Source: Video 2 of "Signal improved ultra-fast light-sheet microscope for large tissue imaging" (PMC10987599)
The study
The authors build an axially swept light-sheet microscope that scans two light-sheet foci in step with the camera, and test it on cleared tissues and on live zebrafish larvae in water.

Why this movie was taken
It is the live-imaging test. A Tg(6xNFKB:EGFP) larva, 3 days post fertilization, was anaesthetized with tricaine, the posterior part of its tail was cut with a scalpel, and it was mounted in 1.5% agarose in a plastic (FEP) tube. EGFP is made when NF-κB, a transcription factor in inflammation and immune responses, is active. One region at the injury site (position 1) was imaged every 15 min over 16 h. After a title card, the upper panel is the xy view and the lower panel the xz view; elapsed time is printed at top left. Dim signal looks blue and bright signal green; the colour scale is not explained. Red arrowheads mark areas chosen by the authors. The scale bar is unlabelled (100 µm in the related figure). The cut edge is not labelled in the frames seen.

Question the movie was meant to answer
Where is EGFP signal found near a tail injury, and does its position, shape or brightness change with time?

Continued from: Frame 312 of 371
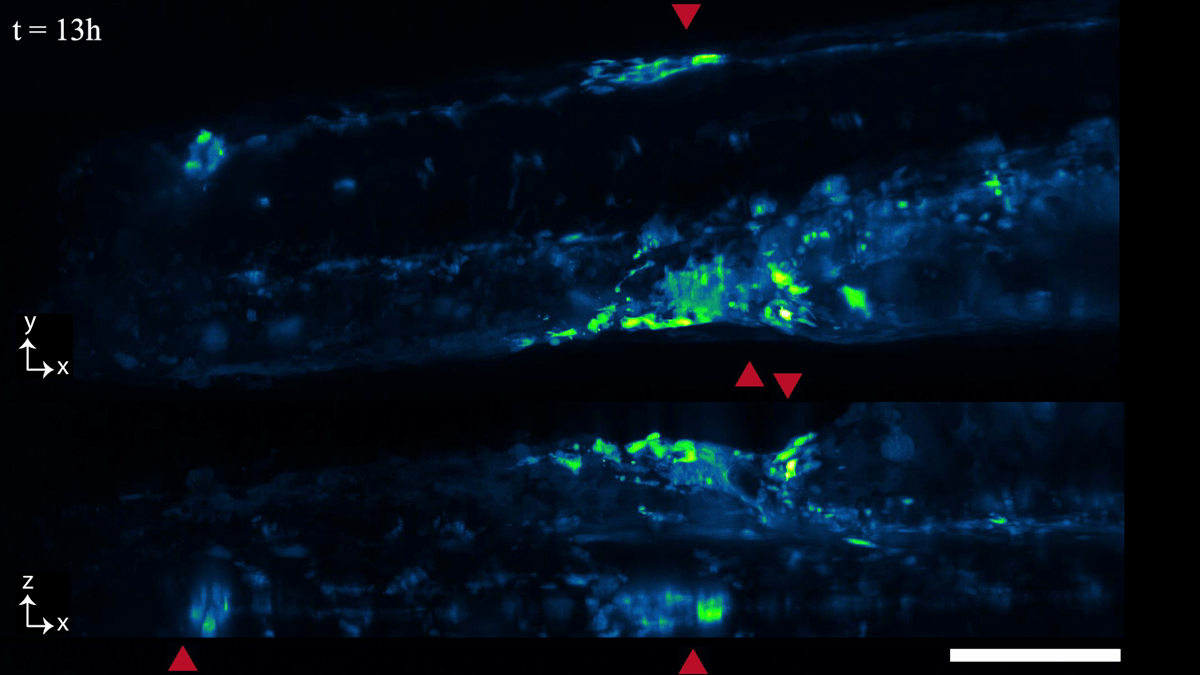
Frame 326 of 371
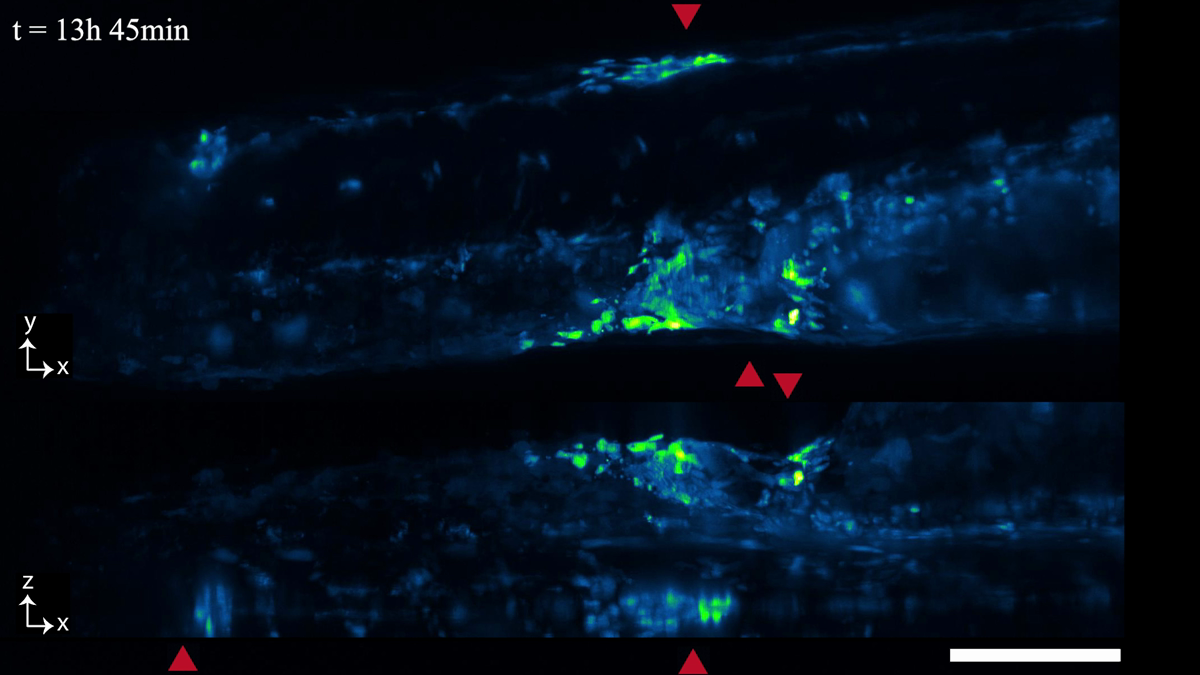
The vent-like structure reopens, which makes the 10 h 30 min closure look like a reversible collapse of a lumen. Its cutward wall and the EGFP-rich fan-shaped body move about 20 µm toward the cut, mostly after 13 h 15 min. The bright cell knot on the other side stays put until 13 h 30 min, then shifts about 5–7 µm away and deeper. By 13 h 45 min, thin walls in xz border dark spaces roughly 30–40 µm long. Refilling with fluid or relaxation of wall muscle could do this, though tissue roll may contribute. The fan-shaped body spreads and dims, as expected if its folded wall unfolds, without any loss of NF-κB activity.

The angular, isolated cell beyond the knot, in place since early in the movie, fades to a blur between 13 h 30 min and 13 h 45 min. It keeps almost the same position in both views, well inside the imaged depth, so it has neither crawled off nor left the volume. EGFP is too stable for NF-κB shut-off to do this in 15 min; blurring or poorer light transmission through the swelling tissue is likelier.

Near the cut, the terminal cluster and leukocyte candidates drift inward together by about 3 µm, again without clear crawling.

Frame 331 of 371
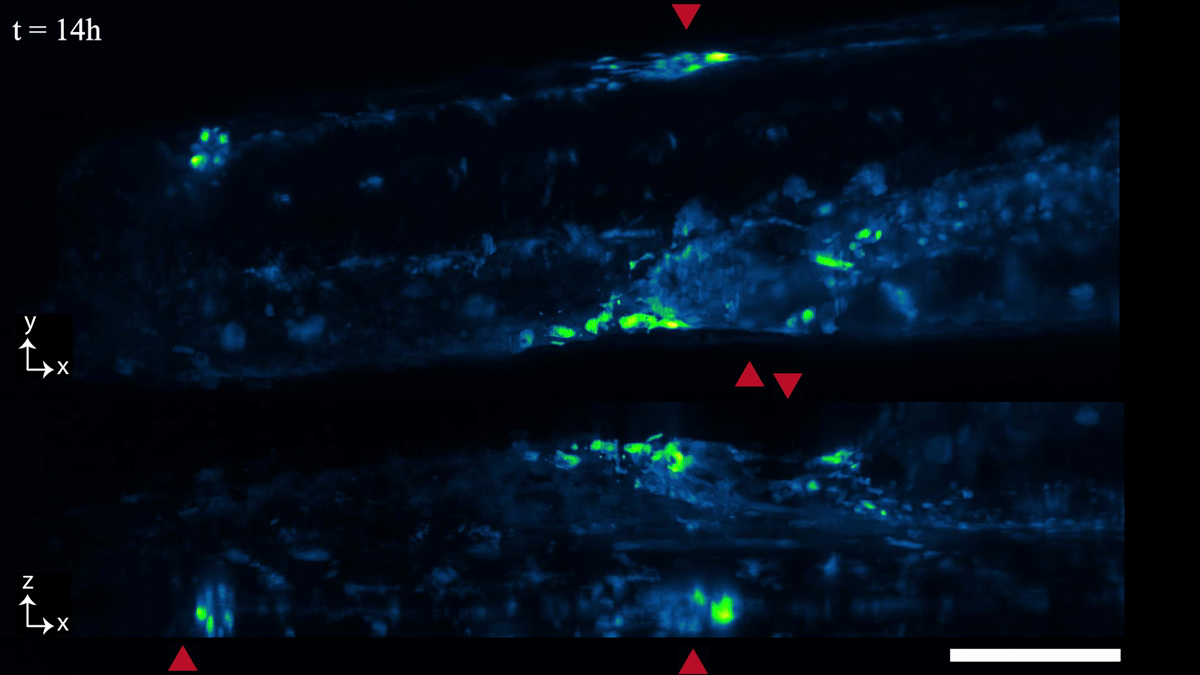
The inner tail tissue now slides rapidly away from the probable cut while parts of the surface hold still. In 15 min the leukocyte candidates near the cut move about 7–9 µm together, mid-tail muscle about 9 µm, and tissue beyond the vent-like structure about 20–25 µm. The main body of the mid-tail neuromast-like cluster is carried along by about 8 µm, whereas the terminal cluster and the EGFP-rich base beside the surface band barely shift. The speed and graded movement fit stretch or residual muscle contraction, with some skin perhaps held by agarose; they argue against directed leukocyte migration.

The vent-like structure's far wall is pulled along, widening the space between its walls. Its bright knot opens into an elongated cell and several separate spots, while the fan-shaped body dims and spreads. That is probably wall unfolding, so wall folding may also have helped gather the knot. The blurred angular cell just beyond travels about 25 µm with this wall and stays blurred.

The terminal cluster stays put but resolves into a small ring of bright cells, strengthening its neuromast identity; a change in depth or clearer light may have revealed this.

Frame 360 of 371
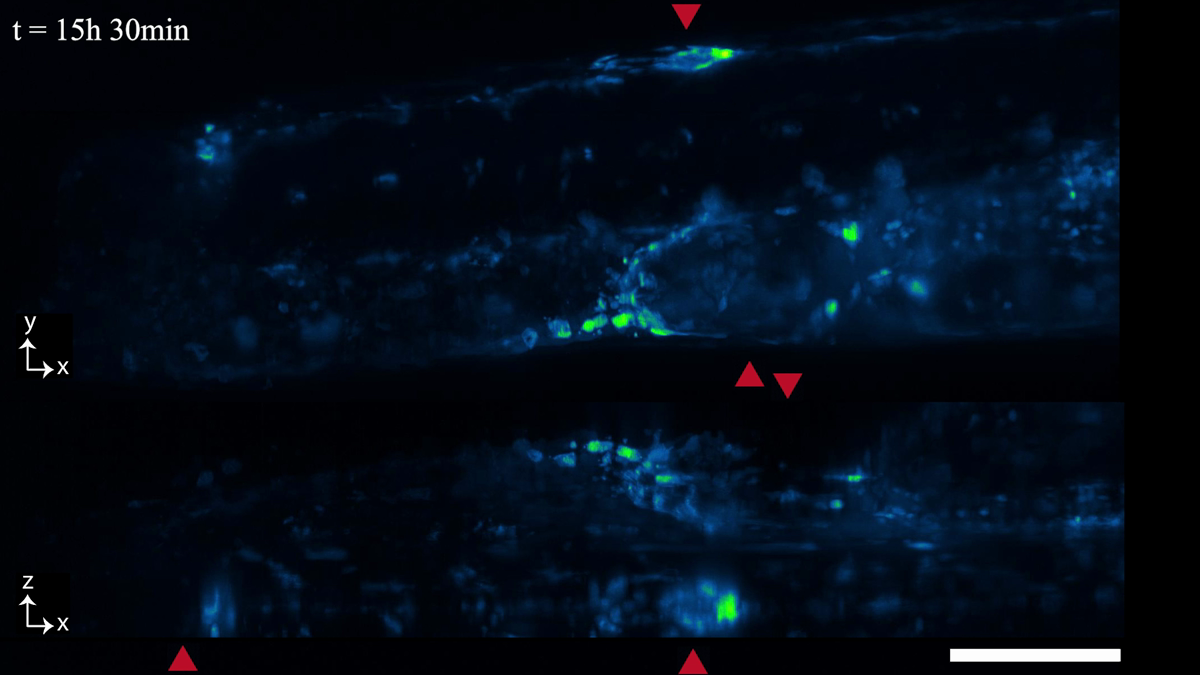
The vent-like structure opens further, probably by stretch or fluid filling. Its cutward wall, previously a broad fan-shaped body, unfolds mainly by 15 h into a thin EGFP-positive arc bordering a dim, rounded space. The arc's surface end stays nearly fixed while its inner end moves about 13 µm away from the probable cut with the tissue beyond. This strengthens the lumen interpretation, though not its identity as the vent.

Several bright cells beyond this space blur together by 14 h 15 min, and comparable cells regain contrast from 15 h. Such a fast, shared, reversible loss fits movement out of focus or poorer light transmission better than NF-κB switching off. One compact cell brightens sharply by 15 h 30 min; return to focus is likelier than new EGFP, but a leukocyte arriving cannot be excluded.

The leukocyte candidates near the cut drift inward another 8 µm or so together. The terminal neuromast-like ring dims gradually in place, perhaps through bleaching, depth change or cell loss.

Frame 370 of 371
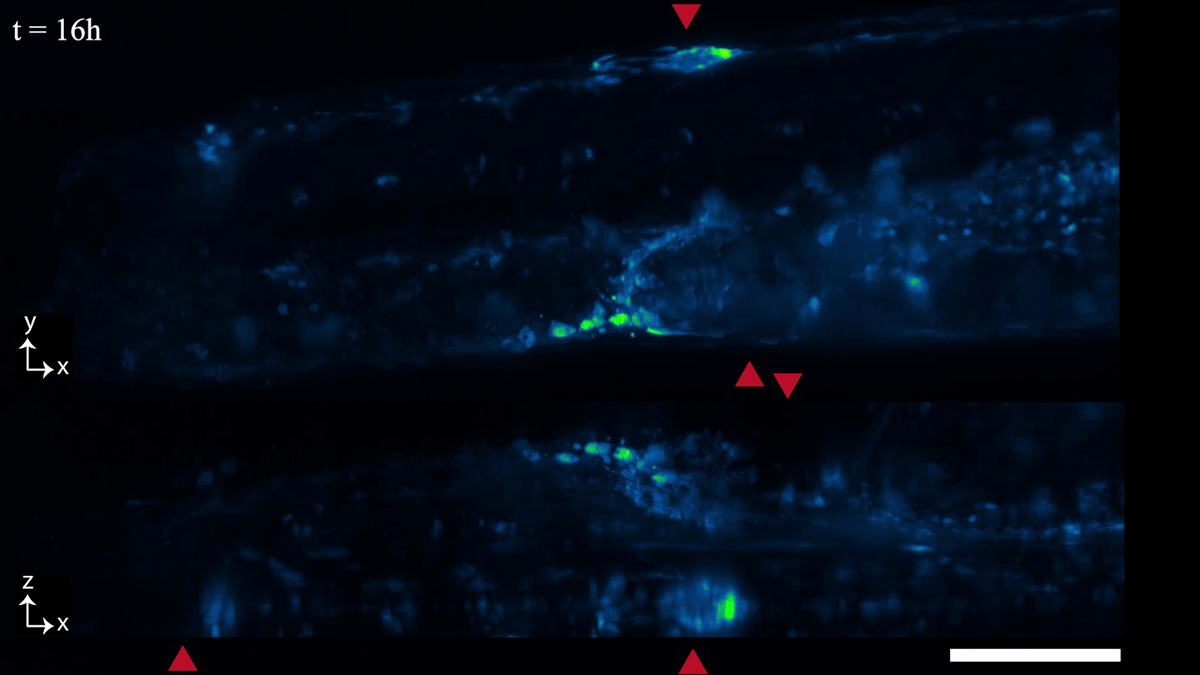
The tissue beyond the vent-like structure keeps deforming to the end. The compact cell that flared at 15 h 30 min loses most of its brightness by 16 h, and a cell closer to the surface dims mainly in the last 15 min. Both positions shift about 10–15 µm cutward, while a third bright cell farther along barely moves. EGFP cannot be lost this fast by NF-κB shutting off. Blurring as the tissue shifts is likelier, and the brief flare now argues against new reporter induction, although a leukocyte passing through remains possible.

Farther from the cut, many small, round EGFP-positive cells become distinct together above a dark space. So sudden and shared a change suggests a cell-rich tissue returning to focus rather than mass recruitment. Lying headward of the vent, it is probably gut wall or tissue along the yolk extension, where the uncut larva also carries reporter signal.

The mid-tail cluster and the leukocyte candidates near the cut stay almost fixed, so the inward drift has paused. At 16 h no leukocyte-like crowd has formed at the probable cut; the strongest EGFP remains in the neuromast-like cluster and around the vent-like wall.

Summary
Tissue damage can release NF-κB from IκB, letting it enter nuclei and drive inflammatory genes and, here, EGFP. Because EGFP matures slowly and persists, the reporter records past activity better than momentary switching. By 1 h the cut tail already contained bright lateral-line-like clusters, a ventral surface band, a dense vent-like mass and scattered leukocyte candidates, a pattern much like that of an uncut larva from the same study. Two clusters near the probable cut joined by 2 h 15 min, then drew inward, forming a dim ring-like group. The mid-tail cluster kept a comparatively fixed rear while extending and fraying cutward. From about 5 h 15 min a thin-walled, vent-like pocket opened; it closed abruptly at 10 h 30 min, reopened by 13 h 45 min and stretched further by 15 h. The surface band moved cutward, largely with the tissue from 6 h 30 min to 8 h, and broke into rounded pieces. Inner tissue first drifted toward the cut, then slid back, fastest at 14 h. Mean signal halved by 16 h. Much of the vent region's loss came within 30 min of 13 h 45 min while tissue near the cut barely dimmed, so blurring or poorer light transmission adds to any bleaching, cell loss or reduced reporter production.

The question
The movie answers partly. EGFP lies in lateral-line-like clusters, in the surface band and vent-like wall, and in scattered internal cells. Its position, shape and brightness clearly change: compare 2 h 15 min, 8 h, 13 h 45 min and 16 h (frames 106, 216, 326, 370). The cause is less clear. Tissue drift, stretch and roll explain many displacements, no leukocyte candidate clearly crawls, and no leukocyte-like crowd forms at the probable cut, although after fin transection at the same age neutrophils peak near 6 h and macrophages persist to 24 h (PMC7604347). The caption's "inflammatory cell movement" is therefore not established. The study's uncut larva (Supplementary Video 4) has similar neuromasts, vent, ventral edge cells and a nearly stationary row of ventral tail cells, so much of this signal is probably constitutive. Without a matched uncut control at this magnification, cell-type markers or the first hour, the movie cannot show which signal the injury induced.

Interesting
Lateral-line-like cells regroup near the cut: their clusters merge by 2 h 15 min, then retract against early tissue drift. This could be organ repair or passive contraction. Confidence is moderate for regrouping, low for cause. Track nuclei with a lateral-line marker, with and without cutting.

The vent-like lumen closes within 30 min and later reopens, while its bright wall folds and unfolds. This may reflect fluid flow from gut or pronephric duct, muscle activity or swelling during long anaesthesia. Confidence is moderate for a lumen and, from its match to the uncut larva, for a vent; low for cause. Use gut, duct and muscle markers, luminal dye and mounted uncut larvae.

The surface band changes from slender, aligned cells at 2 h 15 min to separate rounded pieces by 13 h 45 min. It may be remodelling epithelium or stressed, shedding cells. Confidence is high for the change, low for cause. Combine membrane and epithelial markers with a caspase or death reporter, and inhibit NF-κB to test whether its activity matters.

